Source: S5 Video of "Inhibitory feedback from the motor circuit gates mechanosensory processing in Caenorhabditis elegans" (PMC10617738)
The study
The authors track many freely crawling worms on a plate, detect their behaviour by computer vision, and automatically shine light on individual worms to activate or inhibit chosen neurons. They ask how a worm's current movement affects its response to gentle-touch signals.

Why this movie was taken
It shows one young adult of strain AML496, which expresses gtACR2, a channel that inhibits neurons in blue light, in the turning-associated neurons RIV, SMB and SAA (lim-4 promoter). The touch neurons carry no opsin. Blue light to the whole body is triggered in closed loop when the onset of a turn is detected; the matching experiments list 3 s of light. Single panel: worm in grey on black; green dot, head; green line, body centerline; yellow line, path of the mid-centerline point over the past 10 s; blue, illuminated area. White text at top left reads "Forward" in the first and last frames, apparently a behaviour label. No clock or scale bar is visible; frame interval is not given.

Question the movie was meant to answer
How does the worm move when these neurons are inhibited just after a turn begins?

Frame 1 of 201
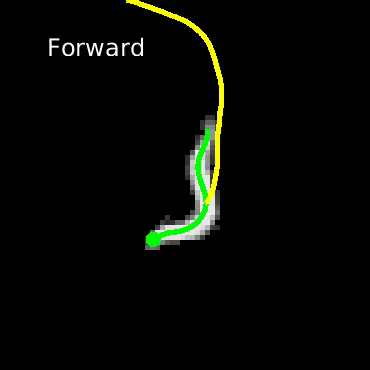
The worm is crawling forward, with its turning-associated neurons still free to act: no illuminated area covers the body, so gtACR2 should be closed. *C. elegans* lies on its side and crawls by passing dorsal-ventral bends from head to tail. In known circuitry, B-type motor neurons excite body-wall muscle on one side while GABAergic D neurons relax the opposite side, with AVB promoting forward drive and AVA backward drive. RIV, SMB and SAA act mainly at the head and neck: SMB and SAA help set head-bend amplitude, and RIV favours the sharp ventral bend of a turn. Once lit, gtACR2 passes chloride and should silence these cells. Because the touch neurons carry no opsin, the experiment asks what the turning neurons contribute once a turn has begun, though blue light alone can also disturb worms.

The mid-body path trails back past the tail without doubling back, supporting sustained forward travel over the past 10 s. The anterior body is swung well away from the posterior axis, while shallower, alternating bends run toward the tail. This could be a deep steering bend or the start of a turn, but the label still reads "Forward". At this resolution, dorsal and ventral cannot be told apart.

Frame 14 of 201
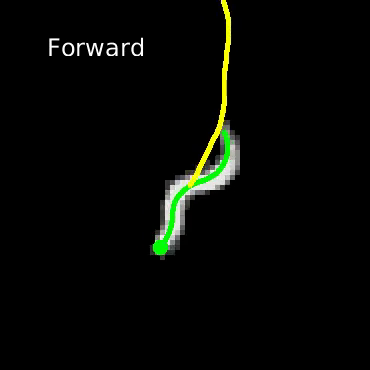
The worm is still crawling forward, and its undulation has moved on by roughly half a cycle. The deep bend that sat just ahead of mid-body has passed back into the posterior body without tightening. Behind the head, a bend to the opposite side has formed and deepened, and the head is now starting to swing back again. This settles the earlier uncertainty: the deep anterior bend was part of the crawling wave, possibly with some steering, and not the start of a sharp turn.

In other work, B-type motor neurons sense the bend of the body just ahead and contract muscle on the same side, which carries each bend tailward. That relay probably operates here, while head circuits that include SMB and SAA help set each new swing. The mid-body path lengthens without reversing and veers gently toward the side the head had first swung to. No illumination has appeared, so this is baseline movement with the opsin-expressing neurons uninhibited.

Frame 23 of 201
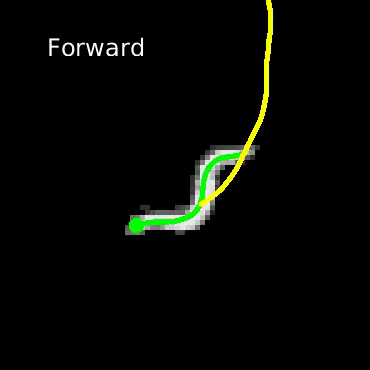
The worm keeps crawling forward and completes about another half-cycle of undulation. The head swing that was just starting has developed into a deep bend behind the head, on the same side as the bend seen at the start. The head then stops swinging and begins to ease back while this bend moves to just ahead of mid-body. The previous anterior bend now lies in the posterior body, and the older one has run out through the tail. Head and body waves therefore remain coupled, as expected if B-type motor neurons relay each head bend backward.

The mid-body path extends without reversing and curves further toward the side of this swing. This fits gradual steering, in which head bends to one side outweigh those to the other; other work links SMB to such steering, but part of the curve may simply be the undulation itself. There is still no illumination, so this deep bend formed with the opsin-expressing neurons uninhibited, and it was not enough to change the "Forward" label.

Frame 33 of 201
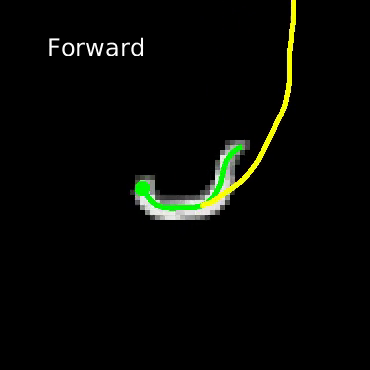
The worm hesitates and then breaks its left-right alternation: the head makes a second deep bend to the same side as the bend now around mid-body, without a full opposite swing between them. The head's easing back that I noted at frame 23 stayed brief and shallow. The anterior body then straightened while the mid-body came almost to a halt over frames 26–29, with the body bends held in place, so forward drive probably dipped for about half a second. The head next swung quickly inward, leaving head, trunk and mid-body curved like a J. As it did so the mid-body moved on again and the older, opposite bend ran out toward the tail, so the forward wave resumed.

Muscle on one side of the head and neck is probably contracting again before the opposite side takes its turn. SMB and SAA could be biasing this swing. RIV would be a candidate if the bend is ventral, but the side cannot be identified. This may be the start of a turn, or only a strong steering swing. The label remains "Forward" and no light has appeared, so both the halt and the bend arose without gtACR2 inhibition.

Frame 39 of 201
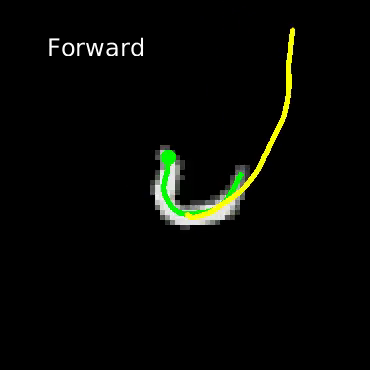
The worm is turning while still crawling forward, using the second same-sided head bend to send its front end back roughly the way it came. The head first hooks further inward, then uncurls and pushes ahead. The deep bend passes from just behind the head into the anterior body, where it joins the same-sided curve around mid-body. The older opposite bend leaves through the tail, so almost the whole worm is curved to one side as an open U.

This favours the start of a turn over an ordinary steering swing, though the head does not touch the body as in a tightly closed omega turn. Head muscle on the inner side has probably relaxed while B-type motor neurons carry the bend tailward. The mid-body starts to follow the head around the curve without reversing. RIV, SMB and SAA may have shaped the bend; they remain unlit, and the label still reads "Forward".

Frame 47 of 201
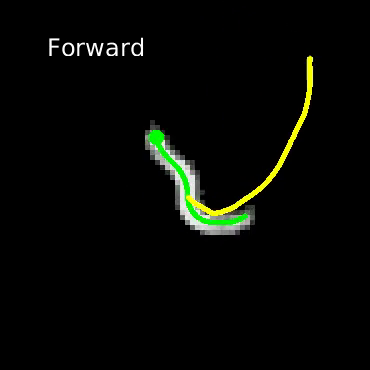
The worm leaves the U-shaped posture and restores left-right alternation while still crawling forward. The head swings quickly to the outside of the curve, making an opposite bend in the neck, pauses, then eases back inward. That new bend travels to just ahead of mid-body, while the deep bend that formed the U passes into the posterior body and the tail end straightens. Head and neck muscle on the outer side has probably taken its turn, with D neurons relaxing the inner side and B-type motor neurons relaying the change backward.

The mid-body follows the head around a distinct corner without reversing, so the repeated same-sided bend did change the heading. The quick return to undulation weakens my frame 39 reading: this was a strong steering bend or shallow turn that never closed. It brought neither a label change nor light, so the worm entered and left the bend without gtACR2 inhibition, a useful baseline for the later lit turn.

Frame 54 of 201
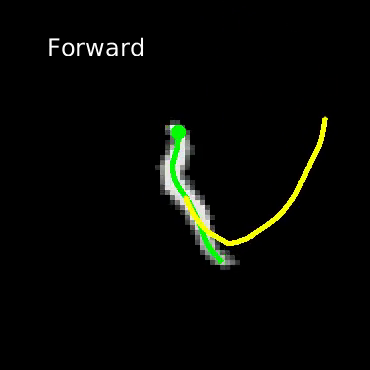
The worm has settled back into regular forward undulation on its new heading, which supports the frame 47 reading that the bend was shallow and never closed. The head keeps swinging toward the inner side of the corner, quickly at first and then more slowly, and forms a moderate bend in the neck that passes into the anterior body. The outer-side bend moves from ahead of mid-body to just behind it, while the last of the deep U-forming bend shrinks and leaves through the tail. Bends therefore alternate along the body again, as expected if head circuits restart each swing and B-type motor neurons relay it backward.

The mid-body advances by about a quarter of a body length without reversing, and its path veers a little further to the inner side. That could be continued steering or just this phase of the undulation. At the end the head tip may be starting to swing outward, but this is near the resolution limit. The label and lack of light are unchanged, so SMB, SAA and RIV remain uninhibited.

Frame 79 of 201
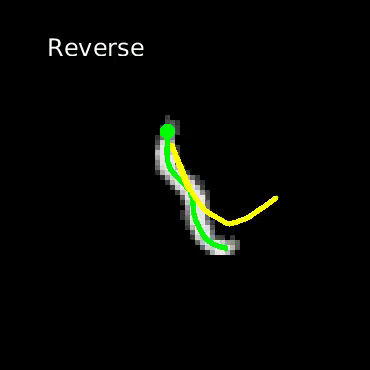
The worm stops its forward crawl and begins a reversal, with no illumination to trigger it. First the head swings outward, confirming the start suspected at frame 54, and a neck bend forms. Mid-body progress then slows to a near standstill while the posture barely changes, and the label switches to "Reverse". Backing is slow at first, then clearer: the bends now travel headward, the neck returns to nearly its frame 54 shape, and a new bend deepens at the tail. The mid-body has backed down its recent path, leaving the path's furthest point level with the anterior body.

In known circuitry, AVA and its partners drive A-type motor neurons, which start waves at the rear, while AVB's forward drive falls. The pause probably reflects this handover. The reversal appears spontaneous, though an unseen sensory cue is possible. SMB, SAA and RIV remain uninhibited. Elsewhere, reversals often end in a sharp turn, but none has started here.

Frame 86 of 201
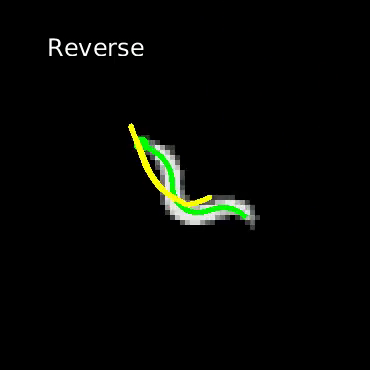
The worm sustains its reversal, and the bending wave now runs headward along the whole body, advancing by roughly half a cycle. The tail bend noted at frame 79 deepens and moves into the posterior body, while a new, opposite bend starts at the tail tip. The bend near mid-body moves into the anterior body and the old neck bend runs out through the head. This supports the earlier idea that AVA-driven A-type motor neurons have taken over and restart the rhythm from the rear.

The mid-body backs closely along its recent path, leaving the path's furthest point just beyond the head, so it has now retreated nearly two-thirds of a body length, up from about 0.4 at frame 79. The tail curves around near the earlier corner. Backing is brisk at first and slows a little at the end, perhaps because the reversal is about to finish, though this could be just a phase of the wave.

The anterior bend is moderate and fits the headward wave, so no turn has begun. There is still no light, so SMB, SAA and RIV remain uninhibited.

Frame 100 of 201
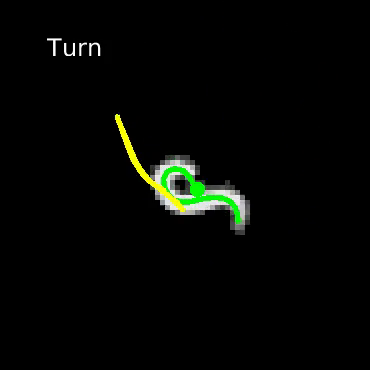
The worm ends its reversal and folds into a sharp, closed omega-like turn, supporting the frame 86 suspicion that the slowing marked the reversal's end. At first the headward wave continues: the tail bend deepens and the old anterior bend leaves through the head, while backing slows nearly to a stop. The head then hooks into the bend already in the anterior body and sweeps round quickly until it meets the trunk near mid-body. Meanwhile the posterior bend starts moving back toward the tail tip, suggesting that forward drive is returning as AVA's backward drive falls.

Muscle on one side of the head and neck is probably contracting strongly, deepening the reversal's last bend instead of alternating. In other work, RIV drives the ventral bias of such turns and SMB and SAA help control their depth; the side is unresolved here. The label becomes "Turn" only after the hook begins, and still no light appears, so the worm closed this turn without visible gtACR2 inhibition.

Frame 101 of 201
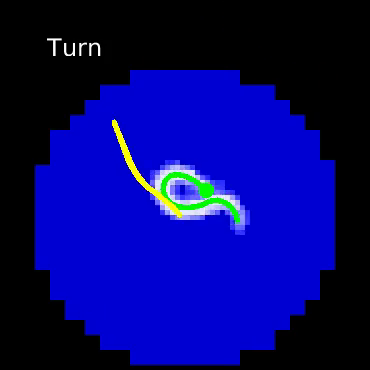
The closed loop now lights the worm in mid-turn: the illuminated area appears around the whole body one frame after the head has met the trunk. RIV, SMB and SAA should start to be silenced here, as gtACR2 opens within milliseconds in other work and lets chloride in, holding the membrane near rest and opposing excitation. The sharp bend had already formed without light, so inhibition cannot have prevented its onset; it can test only how the worm holds, deepens or leaves the turn.

The head slides a little further tailward along the trunk, slightly lengthening the loop, while the tail keeps its opposite bend. This continues the sweep already under way, probably because the contracted neck muscle and returning forward drive outlast the first moment of inhibition. It is too soon to credit gtACR2 with any change. Blue light sensed through LITE-1 could also affect what follows.

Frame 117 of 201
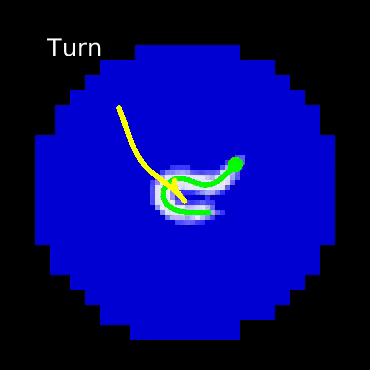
The worm opens the loop and begins to crawl out of the turn while still lit, so RIV, SMB and SAA should still be inhibited. The head first slides along the trunk toward the tail and pauses there. It then lifts clear, leaving head and tail side by side in a hairpin, and swings quickly to the outside, forming an opposite bend in the neck. Meanwhile the deep bend passes from the anterior body to around mid-body, the tail is drawn in and straightens, and the mid-body path kinks back on itself. Together these changes support the return of forward drive suspected at frame 100.

AVB and B-type motor neurons probably now carry the bend tailward. Other head motor neurons, such as SMD or RMD, could drive the outward swing if gtACR2 inhibition is effective. Activity in the three lit classes therefore does not seem essential for leaving this turn, though incomplete silencing is possible. Without a matched unlit turn, the movie cannot show whether inhibition hastened or weakened it. The label still reads "Turn".

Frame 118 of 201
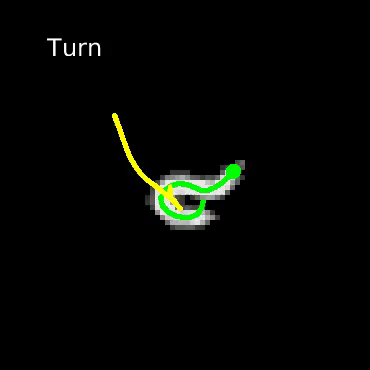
The light goes off while the worm is still leaving the turn, so RIV, SMB and SAA can begin to recover. In other work gtACR2 closes within a fraction of a second after blue light ends, though altered chloride balance or network after-effects could last longer. The worm was lit from frame 101 to 117, about 17 frames; if this was the listed 3 s pulse, each frame is a little under 0.2 s.

The posture hardly changes: the neck stays bent outward, the deep bend stays around mid-body, and head and tail remain apart. The centerline's sudden hook at the tail is a tracking error, because the tail itself still lies straight, so the worm is not curling its tail. The loop therefore opened entirely during illumination, and what follows tests recovery. One frame is too short to show rebound, and the label remains "Turn".

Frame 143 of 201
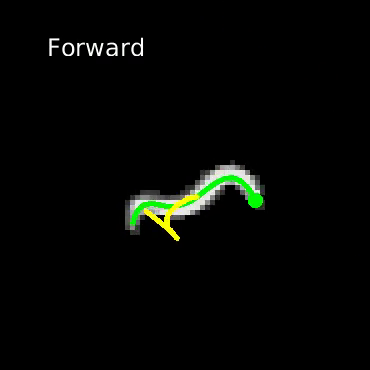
The worm completes its exit from the turn and returns to forward crawling, now with no light holding RIV, SMB and SAA down. The deep turn bend moves from mid-body toward the tail and shrinks, unfolding the hairpin, and the label soon changes to "Forward". AVB and B-type motor neurons are probably driving this tailward wave. The straight tail is again traced correctly, confirming the earlier tracking error.

Recovery is uneven: the body unfolds while the mid-body moves only slowly, and then the worm almost stalls for about a second with its posture little changed (frames 127–133). The head then swings quickly toward the inner side of the turn, forming a new neck bend, and mid-body progress resumes. Bends now alternate along the body, and the new heading is so far roughly a right angle from the pre-reversal one, so the turn reoriented the worm.

The swing could include recovered SMB and SAA activity, but it does not close into another turn, so there is no sign of strong rebound. The stall might reflect slow recovery or a blue-light effect, but the worm also halted briefly at frames 26–29 and for longer before the reversal, both without light, so ordinary variation is enough to explain it. In other work, worms paralysed through gtACR2 in all their neurons recovered movement within a second of light-off (PMC6536681).

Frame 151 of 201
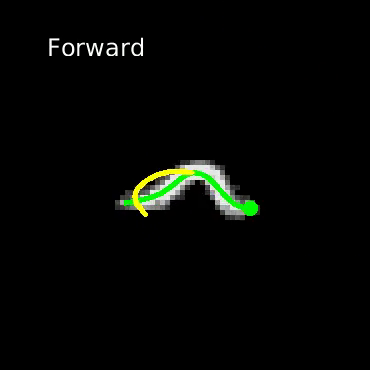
The worm builds on its recovery with regular forward undulation, and the inner-side head swing from frame 143 again proves to be an ordinary wave. The head first swings further inward, making a fairly deep neck bend. It then pushes ahead and starts to swing outward, creating a small opposite bend just behind it, while the neck bend moves to about mid-body. The last of the turn bend leaves through the straightening tail.

Head circuits are therefore alternating again, with B-type motor neurons probably relaying each bend backward. SMB and SAA may be helping to end the inward swing, but their activity is not shown, and alternation alone does not prove full recovery.

The mid-body advances more steadily than during the stall, so any slowing was temporary. Its path curves toward the inner side, and the reversal has dropped out of the 10 s trail. With no light and "Forward" unchanged, there is still no sign of rebound turning.

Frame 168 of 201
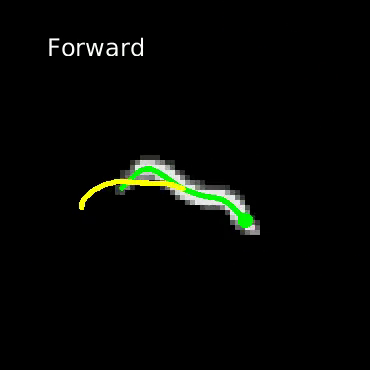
The worm keeps crawling forward through about another half-cycle of undulation, moving slowly at first and then a little faster. The outward head swing noted at frame 151 continues and deepens the outer-side neck bend. The head then swings quickly to the inner side, dips sharply and eases forward, leaving a new inner-side bend in the neck. The large bend at mid-body passes into the posterior body, so the head rhythm and tailward wave remain coupled, probably through B-type motor neurons.

The outer-side bend flattens as it nears mid-body, and the path veers slightly further inward. Unequal dorsal and ventral bends could steer the worm this way, with SMB a candidate, though this phase of the wave could look similar.

The mid-body advances about a third of a body length, roughly two-thirds of the worm's average pace before the reversal. Blue-light after-effects or ordinary variation could explain this; the unlit worm crawled as slowly at times around its early corner. With the light still off, the inward dip opens rather than closing, again giving no sign of rebound turning.

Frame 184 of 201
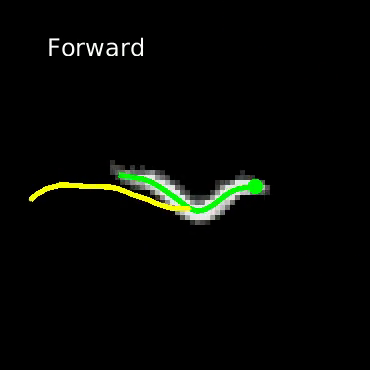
The worm speeds up its forward crawl while completing slightly more than half a cycle of undulation, so its drive is recovering after the turn. The mid-body advances by roughly 0.45 body lengths, more than the third noted at frame 168 over a similar span. This equals its average pace before the reversal, so the slow crawl after the turn was temporary.

The head pushes a little further inward, swings quickly to the outer side, then deepens that bend more gradually before easing back inward. The outer-side neck bend travels to mid-body and the old posterior bend leaves through the tail, fitting the B-type relay. The path veers inward, then levels off as this deeper outward bend reaches mid-body, so sustained inward steering becomes less likely.

Other work finds that losing SMB increases bending amplitude (PMC4549117), but a single deep swing this long after the light need not mean lingering inhibition. It resembles the unlit bends early in the movie and opens without becoming a turn.

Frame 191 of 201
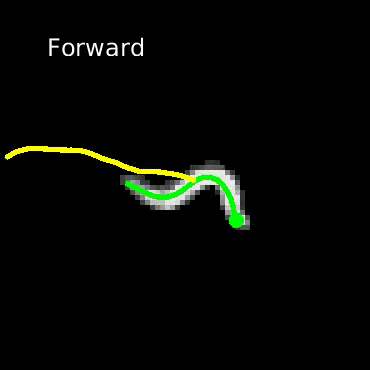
The worm crawls faster still, at or slightly above its quicker bouts before the reversal. The mid-body advances by a little over a quarter of a body length in seven frames, about what it covered in the eight frames before frame 54. Forward drive through AVB and the B-type motor neurons has probably recovered, whether the earlier slowing came from the light, from the turn itself or from ordinary variation.

The head's inward easing becomes a fast, deep swing that leaves the front end nearly perpendicular to the trunk, then the head tip begins to ease outward. The new inner-side bend moves to just ahead of mid-body as the outer-side bend passes into the posterior body and the older bend leaves through the tail, so the head and body waves remain coupled.

The path dips inward again, which keeps inward steering possible, perhaps with SMB involved. The bend is already opening, and with no light and the label unchanged, it resembles the deep unlit swings before the turn more than rebound.

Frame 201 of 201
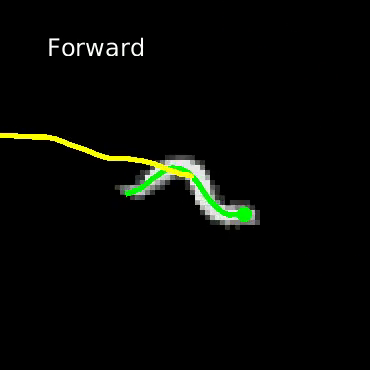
The worm ends the movie still crawling forward, with head swings and body waves coupled. The head's outward easing continues quickly at first, then more gradually, making a moderate outer-side neck bend. The inner-side bend shifts from just ahead of mid-body to just behind it as the older outer-side bend runs out through the tail, as the B-type relay would predict.

The mid-body advances about a fifth of a body length in ten frames, nearly stalling midway, so the pace at frame 191 was a fast phase. Averaged since frame 168, however, the worm has crawled at its pre-reversal pace, and it showed similar brief halts before any light. AVB drive may be fluctuating as part of ordinary variation; nothing ties this slowing to the light. The path again veers inward, keeping mild steering possible.

No second light or rebound turn has appeared. Overall, this worm opened a turn that was already closed and resumed crawling despite presumed inhibition of RIV, SMB and SAA, but one animal without a matched unlit turn cannot show what inhibition changed.

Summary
The worm crawls by making alternating head swings, which B-type motor neurons probably relay tailward as body waves. At frame 1 it moves forward; over frames 33–47, after a brief halt, repeated same-sided head bends carry it round a corner without a closed turn. By frame 79 it has paused and begun reversing without light, and waves run headward, fitting a handover from AVB to AVA and A-type motor neurons. It backs up nearly 0.8 body lengths, and by frame 100 the reversal's last anterior bend has deepened into a closed, omega-like turn.

Blue light covers the worm from frame 101 to 117 (about 0.17 s per frame, from both the 10 s path and the listed 3 s pulse). It should open gtACR2 and silence RIV, SMB and SAA. During this time the head slides along the trunk, lifts clear and swings outward. After light-off at frame 118, the worm nearly stalls, then by frame 143 crawls forward, roughly a right angle from its pre-reversal heading; further drift makes this about 120° by frame 168. Undulation continues to frame 201 at an uneven pace that, after frame 168, averages the same as before the reversal, without another turn.

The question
The movie answers this partly. Under presumed inhibition, this worm does not freeze in its turn or reverse again. It opens the loop, makes an opposite neck bend and passes the turn bend tailward (frames 101–117), then resumes forward crawling after the light ends (by frame 143). In the companion S6 movie, blue light is paired with touch-neuron activation; that worm's label switches to "Reverse" two frames after light-on and it backs away. That fits the touch signal, and not inhibition alone, driving the reversal, though each movie shows one animal.

Full activity of these three classes seems unnecessary for leaving a turn. The head had already met the trunk before the light (frame 100), so the movie does not test whether the neurons are needed to start or close it. Elsewhere, RIV calcium rises just before a turn and falls before it ends, and ablating the three classes abolishes complete omega turns (PMC7338056), so the light may have come when much of their work was done. With one worm, no matched unlit turn, no opsin-free control and no measure of silencing, any change in turn speed or depth remains unknown.

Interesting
1. The early corner (frames 33–47), closed turn (frame 100) and later mild drift (frames 151–201) all curve toward the same body side. One bias, perhaps ventral, may act in both steering and sharp turns. The shared side is fairly clear; the cause is a guess. Identifying the vulva in many worms, with RIV or SMB silenced, would test it.

2. The posterior bend starts moving tailward while the head is still hooking in (frames 94–100). Forward drive may return before the turn is complete, so turning would overlap the switch from backward to forward movement. Confidence is moderate. Imaging AVA, AVB and RIV calcium alongside body curvature could order these events.

3. The near-stall (frames 127–133) follows light-off, but similar halts occur without light at frames 26–29 and 60–69, and again long after it at 195–198. Ordinary variation therefore explains it well enough; confidence in any light effect is low. Comparing halt rates after the pulse with unlit stretches, in opsin-free and *lite-1* mutant controls, would separate these.

